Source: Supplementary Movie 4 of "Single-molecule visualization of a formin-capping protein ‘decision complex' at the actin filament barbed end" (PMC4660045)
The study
The authors use multi-wavelength single-molecule TIRF microscopy with purified proteins, no cells, to study how the formin mDia1, which promotes elongation of actin filaments at their barbed ends, and capping protein (CP), which binds barbed ends and arrests growth, affect each other.

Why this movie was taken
It is the second example of one filament followed with both labelled proteins present. Actin (rabbit muscle, 10% Alexa Fluor 488-labelled, 0.5-1 µM, with profilin) is shown blue, appearing blue-green in the frames; 549-mDia1 is yellow; 649-CP (SNAP-tagged chicken CapZ, used at 3-12 nM) is red. In the paper's merged images the yellow and red channels are slightly offset, so molecules at the same place appear as adjoining spots. The arrowhead was added by the authors to mark the barbed end followed; its colour is annotation, not fluorescence. Single panel, 17 x 23 µm (122 nm per pixel). Images were normally taken every 5 s; playback is 31x. No clock or scale bar is visible.

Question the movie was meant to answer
Which labelled proteins are at the marked barbed end over time, and does the filament grow or not meanwhile?

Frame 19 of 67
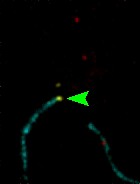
An actin filament grows mainly at its barbed end, where two proteins with opposite effects can bind. From other work, mDia1 is a dimer whose FH2 domains encircle the terminal subunits and step along as each new one is added, while its FH1 arms deliver profilin-actin, so growth is fast and the formin rides the end. CP, an α/β heterodimer, clamps the same terminal subunits and blocks addition, usually for many minutes. Because their binding sites overlap, the two were long expected to exclude each other. Labelling both tests whether they simply compete for the end or can meet there, and what happens to growth.

At this moment the marked filament's barbed end carries mDia1: its signal sits right at the tip, with no distinct CP spot adjoining it, so the end appears to be formin-bound and uncapped. It is therefore probably elongating, though one frame cannot show growth. CP is present, as isolated spots away from filaments that are probably stuck to the glass; another spot overlies the side of the neighbouring filament, where CP is not expected to bind, so it too may be on the surface. A second mDia1 spot lies off the marked filament. The neighbouring filament's visible tip carries neither label clearly, and its polarity cannot be told here.

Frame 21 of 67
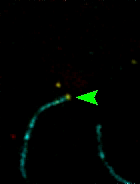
The marked filament is elongating with mDia1 riding its barbed end, which supports the earlier guess. The bright actin patch partway along serves as a fixed reference on the filament. The stretch from patch to tip lengthens by roughly 1.3-1.6 µm while the patch itself shifts back, so tip movement alone understates growth. At the usual 5 s interval that is about 50-60 subunits per second. From other work, a free end at ≤1 µM actin adds only about ten, whereas mDia1 fed by profilin-actin adds about 45 at 1 µM actin (PMC4660058), so this speed fits FH1 arms feeding profilin-actin to a processive FH2 dimer. The thermally swinging tip briefly separates mDia1 from the actin signal, probably because the channels are imaged in sequence, and the two meet again.

No distinct CP spot adjoins the tip. The earlier CP spots, including the one on the neighbour's side, are gone, so they were probably brief visits rather than lasting adsorption. The off-filament mDia1 stays put, probably stuck to the glass.

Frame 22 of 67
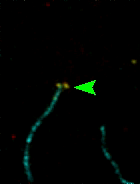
The marked filament still carries mDia1 at its barbed end, and nothing shows that CP has joined it. The faint CP-channel edge beside the formin is no stronger than the one seen while mDia1 held the end before, and the nearby stuck formin, which has no filament end to cap, shows a similar edge. It is therefore probably background or spread of signal between channels.

Thermal motion has swung the flexible end up beside that immobile mDia1, so the two formin spots are neighbours, not two formins on one end. Two bright actin patches keep their spacing, as fixed landmarks should. Beyond the outer one, actin extends by roughly 0.3-0.5 µm, while the formin lies up to 0.8 µm further out than before. The actin signal stops short of the formin, probably because the tip moved between channels. Growth therefore probably continued for some of the interval, but slowing cannot be excluded. One CP spot left of the filament stays put, so it is probably stuck to the glass.

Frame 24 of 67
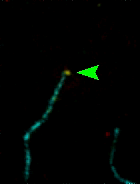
The marked filament is still elongating with mDia1 on its barbed end, so the end has not been arrested. From the inner bright actin patch to the formin, the filament lengthens from roughly 8.3 to 9.4 µm. The actin signal alone gains more, about 1.7 µm, because it fell short of the formin before. At the usual 5 s interval that is about 40-65 subunits per second, still in the range expected of a formin feeding profilin-actin. The swinging end moves past the second mDia1, still bound to the glass midway, which then disappears by detaching or bleaching. The CP-channel edge at the tip stays faint and gives no distinct spot.

A weak mDia1-channel spot now shows on the filament's side. It keeps about 6 µm from the inner patch while the tip grows away from it, so it is fixed to the lattice rather than tracking the end. It could be a side-bound mDia1.

The CP left of the filament has gone, so it was a brief visit, not lasting adsorption. A new CP lies about 1 µm from the neighbour's tip, too far away to be capping it.

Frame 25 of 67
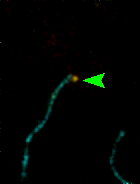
The marked filament is probably still elongating, with mDia1 staying on its barbed end through another round of subunit addition. The tip has not moved farther out along the original line because thermal motion has bowed the distal filament sideways. Measured along its curve from the same bright actin patch, the filament has gained roughly 0.6-0.8 µm. At the usual 5 s interval that is about 45-60 subunits per second, close to the previous rate, though bending blurs the estimate. A curve over this distance is expected, as actin's persistence length is about 10 µm (from other work).

A dim CP-channel fringe surrounds the formin spot, slightly more evident than before, but it is diffuse and resembles the background haze. It is too weak to call CP binding, and growth gives no sign of arrest.

The CP near the neighbouring filament has gone, so it was another brief visit or it bleached. The neighbour's visible tip still carries neither label.

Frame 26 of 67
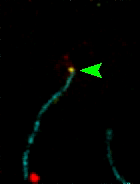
The marked filament keeps mDia1 on its barbed end and is probably still elongating. Thermal bending has changed the distal curve, so tip displacement is a poor guide. Measured along the filament from the same bright actin patch, the formin is only about 0.2-0.5 µm farther out, but the actin edge gains about 0.7 µm. The two differ because the formin had been displaced ahead of the actin signal a frame ago and now sits on it again. At the usual 5 s interval that is about 15-50 subunits per second, and the actin edge alone gives no sign of slowing.

CP-channel haze surrounds the tip and extends beyond it, with a dim spot about 1.5 µm away. It is broad and low, unlike a single bound CP, so it neither resolves as a CP beside the formin nor excludes a CP moving through, smeared by motion.

A bright CP has landed about 1 µm from the filament's proximal stretch, probably on the glass. It is far from the marked barbed end, so it cannot be capping it.

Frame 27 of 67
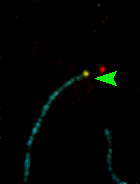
The marked filament is still elongating with mDia1 on its barbed end, at full speed. Thermal motion has swung the distal filament sideways into a smooth arc, so tip position alone says little. Along the curve from the same bright actin patch, the filament is roughly 0.9-1.1 µm longer. Taken alone that would be about 65-80 subunits per second, but averaged with the smaller gain before it, each interval adds about 0.6-0.9 µm, or 45-65 subunits per second, so the unevenness is probably bending error rather than a change in FH2 stepping.

A sharp CP spot has appeared near the end, but about 2 µm beyond the formin, far more than the channel offset. A swing of the tip between channels is also unlikely to explain it, because the filament measured from the patch is too short to reach that point. This CP has probably landed on the glass. The formin has no clear CP fringe, and the earlier haze beside it has gone.

The CP beside the proximal stretch has also gone, so it was a brief visit or bleached.

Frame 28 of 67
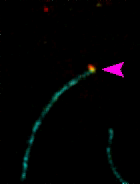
CP has probably joined mDia1 on the marked filament's barbed end without displacing it. A strong CP signal now adjoins the formin, about 0.3 µm away as the channel offset would place a shared position, and several times brighter than the earlier faint fringes, while the mDia1 signal persists. If both hold the end, binding is not strictly exclusive. CP may contact terminal subunits that the FH2 ring leaves partly exposed as it steps, but that is a guess. A CP resting on glass under the tip could look the same, so the test is whether it follows the tip's swings.

Growth continued for at least part of the interval: along the curve from the same patches, the formin is roughly 0.4-0.6 µm farther out, somewhat less than most earlier gains. CP could have arrived at any time between frames, so arrest cannot be judged until the next ones.

The CP seen beyond the tip is gone; whether it is this molecule cannot be traced. Another CP has landed far from both filaments, probably on glass.

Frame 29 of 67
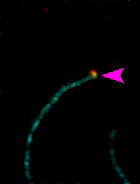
CP is bound together with mDia1 at the marked barbed end, and elongation has probably stopped. Thermal motion swung the tip by about 0.7 µm, and the CP and formin signals moved with it by the same amount in the same direction, staying adjoined. This passes the test set in the last note: a CP lying on the glass would have stayed behind, as the distant CP has, barely moving while dimming.

Measured along the filament, the formin shows no clear gain from either the inner or outer bright actin patches, if these are matched correctly, whereas earlier intervals usually added 0.6-0.8 µm. One interval cannot separate full arrest from strong slowing, given a bending error of roughly 0.3 µm.

CP probably blocks subunit addition even though FH2 remains in place, so the FH1 arms can still capture profilin-actin but cannot deliver it productively. The frames cannot show how the two share the terminal subunits, or which will leave first.

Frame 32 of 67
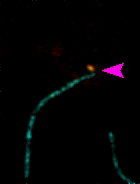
CP and mDia1 still share the marked barbed end, and elongation has effectively stopped. Along the filament from the inner bright actin patch, the actin tip stays at about 11.5 µm, changing by no more than the 0.3 µm bending error. At the usual 5 s interval, fewer than about 7 subunits per second are being added, against 45-60 before. The single-interval doubt is now largely removed: three intervals at the earlier rate should have added roughly 2 µm.

The two proteins move up to about 0.9 µm with the swinging filament end, so they are not on the glass. They lie about 0.8 µm beside the actin tip, probably from motion between channels or misregistration rather than release. CP now overlaps mDia1 more fully and looks dimmer, but it has not clearly left.

Lasting co-occupancy argues against strict exclusion or instant displacement. CP probably jams subunit addition while FH2 keeps its hold; which will dissociate first remains open.

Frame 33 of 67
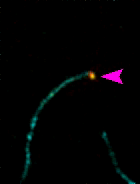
The barbed end remains arrested with mDia1 and CP both holding it, and this frame strengthens the case that they are bound to the filament. The pair, set about 0.8 µm to one side of the actin tip a frame ago, has moved about 1 µm and now touches the tip, about 0.3-0.4 µm to its other side. A gap that shrinks and changes side fits tip motion between channels; neither release into solution nor a fixed misalignment would do this.

CP is again visible as a signal adjoining mDia1, on the same side as before, as a fixed channel offset would give, so its earlier dimming was not departure.

The filament has swung into a smoother arc, but from the inner bright actin patch to the actin tip it still measures about 11.5-11.8 µm, unchanged within the bending error. An uncapped, formin-driven end would have added roughly 0.7 µm. The FH2 dimer probably keeps its grip without stepping while CP blocks the next subunit. Neither protein has yet displaced the other.

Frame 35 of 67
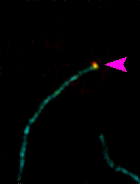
The barbed end remains arrested with mDia1 and CP both holding it, and the longer pause makes a brief stall less likely. From the inner bright actin patch, the formin is still about 12 µm along the filament. The actin tip is at most about 0.3 µm farther out, within the bending error, whereas formin-driven growth should have added 1.2-1.6 µm over these two intervals.

The end swings by about 1.3 µm, carrying both proteins with it. CP stays about 0.3 µm to the same side of mDia1, as the channel offset predicts for a shared site. This free movement also argues against the other way a formin-bound end could stall, by mDia1 sticking to the glass. CP blocking the terminal subunits remains the better explanation. The movie cannot exclude CP held mainly through contact with the formin, but other work concluded that each protein binds the terminal actin, not its partner (PMC4660058).

So far mDia1 has neither pushed CP off nor been pushed off. In this shared state, each protein probably loosens the other's grip, as measured in other work (PMC4660058), but no dissociation has yet shown this here.

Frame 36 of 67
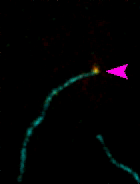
The barbed end stays arrested and still holds mDia1, and CP is probably still bound, although its signal has weakened. From the outer bright actin patch to the tip the filament measures about 3 µm in both frames, and from the inner patch it stays at about 11.5 µm. Formin-driven growth at the earlier rate would have added 0.6-0.8 µm, so the terminal subunits are evidently still blocked.

CP now appears as a dimmer signal that largely merges with mDia1, on the same side as before, after the end swung about 0.6 µm. A similar dimming at frame 32 reversed, so motion between channels, a change of height in the evanescent field, or dye fluctuation is more likely than departure. If CP had left, FH2 should be able to step again and the filament should lengthen, unless release came late in the interval. Renewed growth would therefore be the clearest sign that mDia1 has outlasted CP; none is visible yet.

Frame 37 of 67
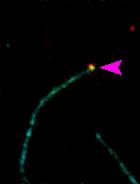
CP and mDia1 still hold the barbed end together, and it remains arrested. The CP signal has become sharp and bright again, about 0.25-0.3 µm to its usual side of mDia1. Its weakening a frame ago was therefore probably tip motion or fluctuation rather than departure, although one CP quickly replacing another cannot be excluded.

From the outer bright actin patch to the tip, the filament still measures about 3 µm, and the next patch inward also shows no gain. Renewed formin-driven stepping should have added 0.6-0.8 µm. Meanwhile the filament's bends have relaxed into a smoother arc, and both proteins moved about 0.65 µm with the free end.

CP has now been present for about nine intervals, roughly 45 s at the usual 5 s, so the shared state is more than a fleeting collision. CP probably keeps FH2 from stepping without forcing it off. Another CP has landed about 7 µm away, probably on glass.

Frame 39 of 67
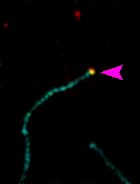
The barbed end remains arrested with mDia1 and CP both holding it, so neither has yet displaced the other. Thermal motion bends the filament more sharply and lowers its tip by about 0.5 µm. Along the curve, however, the inner bright actin patch is still about 11.6 µm from the tip, and any gain beyond the outer patch, at most about 0.2 µm, is within error. Resumed formin-driven growth should have added 1.2-1.6 µm over these two intervals.

The CP signal partly merges with mDia1 midway, then shows again as an edge on its usual side. Without lengthening, this is probably fluctuation or motion between channels rather than release.

CP has now held the end for about 11 intervals, roughly 55 s at the usual 5 s. The CPs seen elsewhere, including the distant one in the last note, come and go within a frame or so. That contrast suggests that the filament end, perhaps with help from mDia1, retains CP far better than the glass does.

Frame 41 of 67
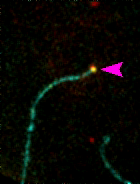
The barbed end remains arrested, still occupied by both mDia1 and CP. The free end bends into a smoother curve, yet the filament from the inner bright actin patch to the tip stays at about 11.5 µm, unchanged within error. Formin-driven growth should have added another 1.2-1.6 µm. Since CP arrived, about 13 intervals have passed, roughly 65 s at the usual 5 s, in which uncapped growth would have added about 8 µm.

CP stays on its usual side of mDia1 in every frame, while the two CPs seen elsewhere before have gone. A CP about 1.7 µm from the neighbour's curled tip is too far away to be capping it, and the wider haze across channels is probably raised background.

From other work, CP alone stays on barbed ends for many minutes, so 65 s together cannot yet show whether mDia1 loosens its grip, or CP loosens mDia1's.

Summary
MDia1 rides an actin filament's barbed end. From other work, its FH2 ring steps with each added subunit while its FH1 arms deliver profilin-actin. CP clamps the same terminal subunits and blocks addition. Times assume the usual 5 s per frame.

From frame 19 to 25 (about 90-120 s), the marked end carried mDia1, and the filament grew from roughly 5.7 to 10 µm beyond the inner bright actin patch. That is about 50-55 subunits per second, far above a free end at this actin concentration. Growth continued through frame 27.

By frame 28 (about 135 s) a CP signal had joined mDia1. By frame 29 both moved together with the swinging tip, and elongation had stopped. The length stayed near 11.5-12 µm through frame 41 (about 200 s), while thermal bending continued. CP therefore probably jams subunit addition without forcing the formin off at once.

After the noted frames, the shared state lasts until frame 50, about 110 s in all. By frame 51 mDia1 has left while CP stays at the tip, and the filament still does not grow. CP is last seen at frame 66 and is missing in frame 67, the last, by release or bleaching.

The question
The marked end carries mDia1 alone and grows (frames 19-27), carries mDia1 and CP together without measurable growth (frames 28/29-50), then carries CP alone, still without growth (frames 51-66). The movie answers this clearly: frames 19 and 25 show formin-driven growth, 29, 35 and 41 show shared occupancy at constant length, and 50 and 51 bracket mDia1's loss. Both proteins follow the free end, which rules out CP lying on the glass.

The sequence shows that CP joined before mDia1 left, but mDia1's loss could in principle be bleaching, and the movie cannot show whether CP hastened it. It also cannot show whether CP touches actin directly or is held partly through mDia1. This is one filament.

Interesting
1. Before the noted frames, the filament also stops growing for about six intervals (frames 9-15, length steady near 10.5 µm) with mDia1 at the end and no distinct CP spot, then resumes at full speed. An unlabelled or dark CP that joined and left would explain it, as would a pause of the formin itself. Confidence in the pause is high, in its cause low. Counting such pauses with and without CP would separate the two.

2. A faint mDia1-channel spot lies along the filament, about 5.8 µm behind the tip in frames 29, 35 and 41. From frame 21 onward it keeps about 6 µm from the inner patch, even while the tip grows away, so it is fixed to the lattice. It could be mDia1 bound to the filament's side, or overlap from an actin speckle. Confidence in its identity is low. Imaging filaments without labelled mDia1 would distinguish these.

3. mDia1 stays on the arrested end for about 110 s. A stalled FH2 ring may hold the end in reserve, so that CP loss would restart fast growth. In this filament mDia1 went first, but another movie of this study shows growth resuming with mDia1 after CP leaves, and in other work the same formin restarts after CP loss, while each protein speeds the other's departure (PMC4660058). Dwell times of CP and mDia1 across many filaments, alone and together, with bleaching controls, would show how often each outcome occurs.

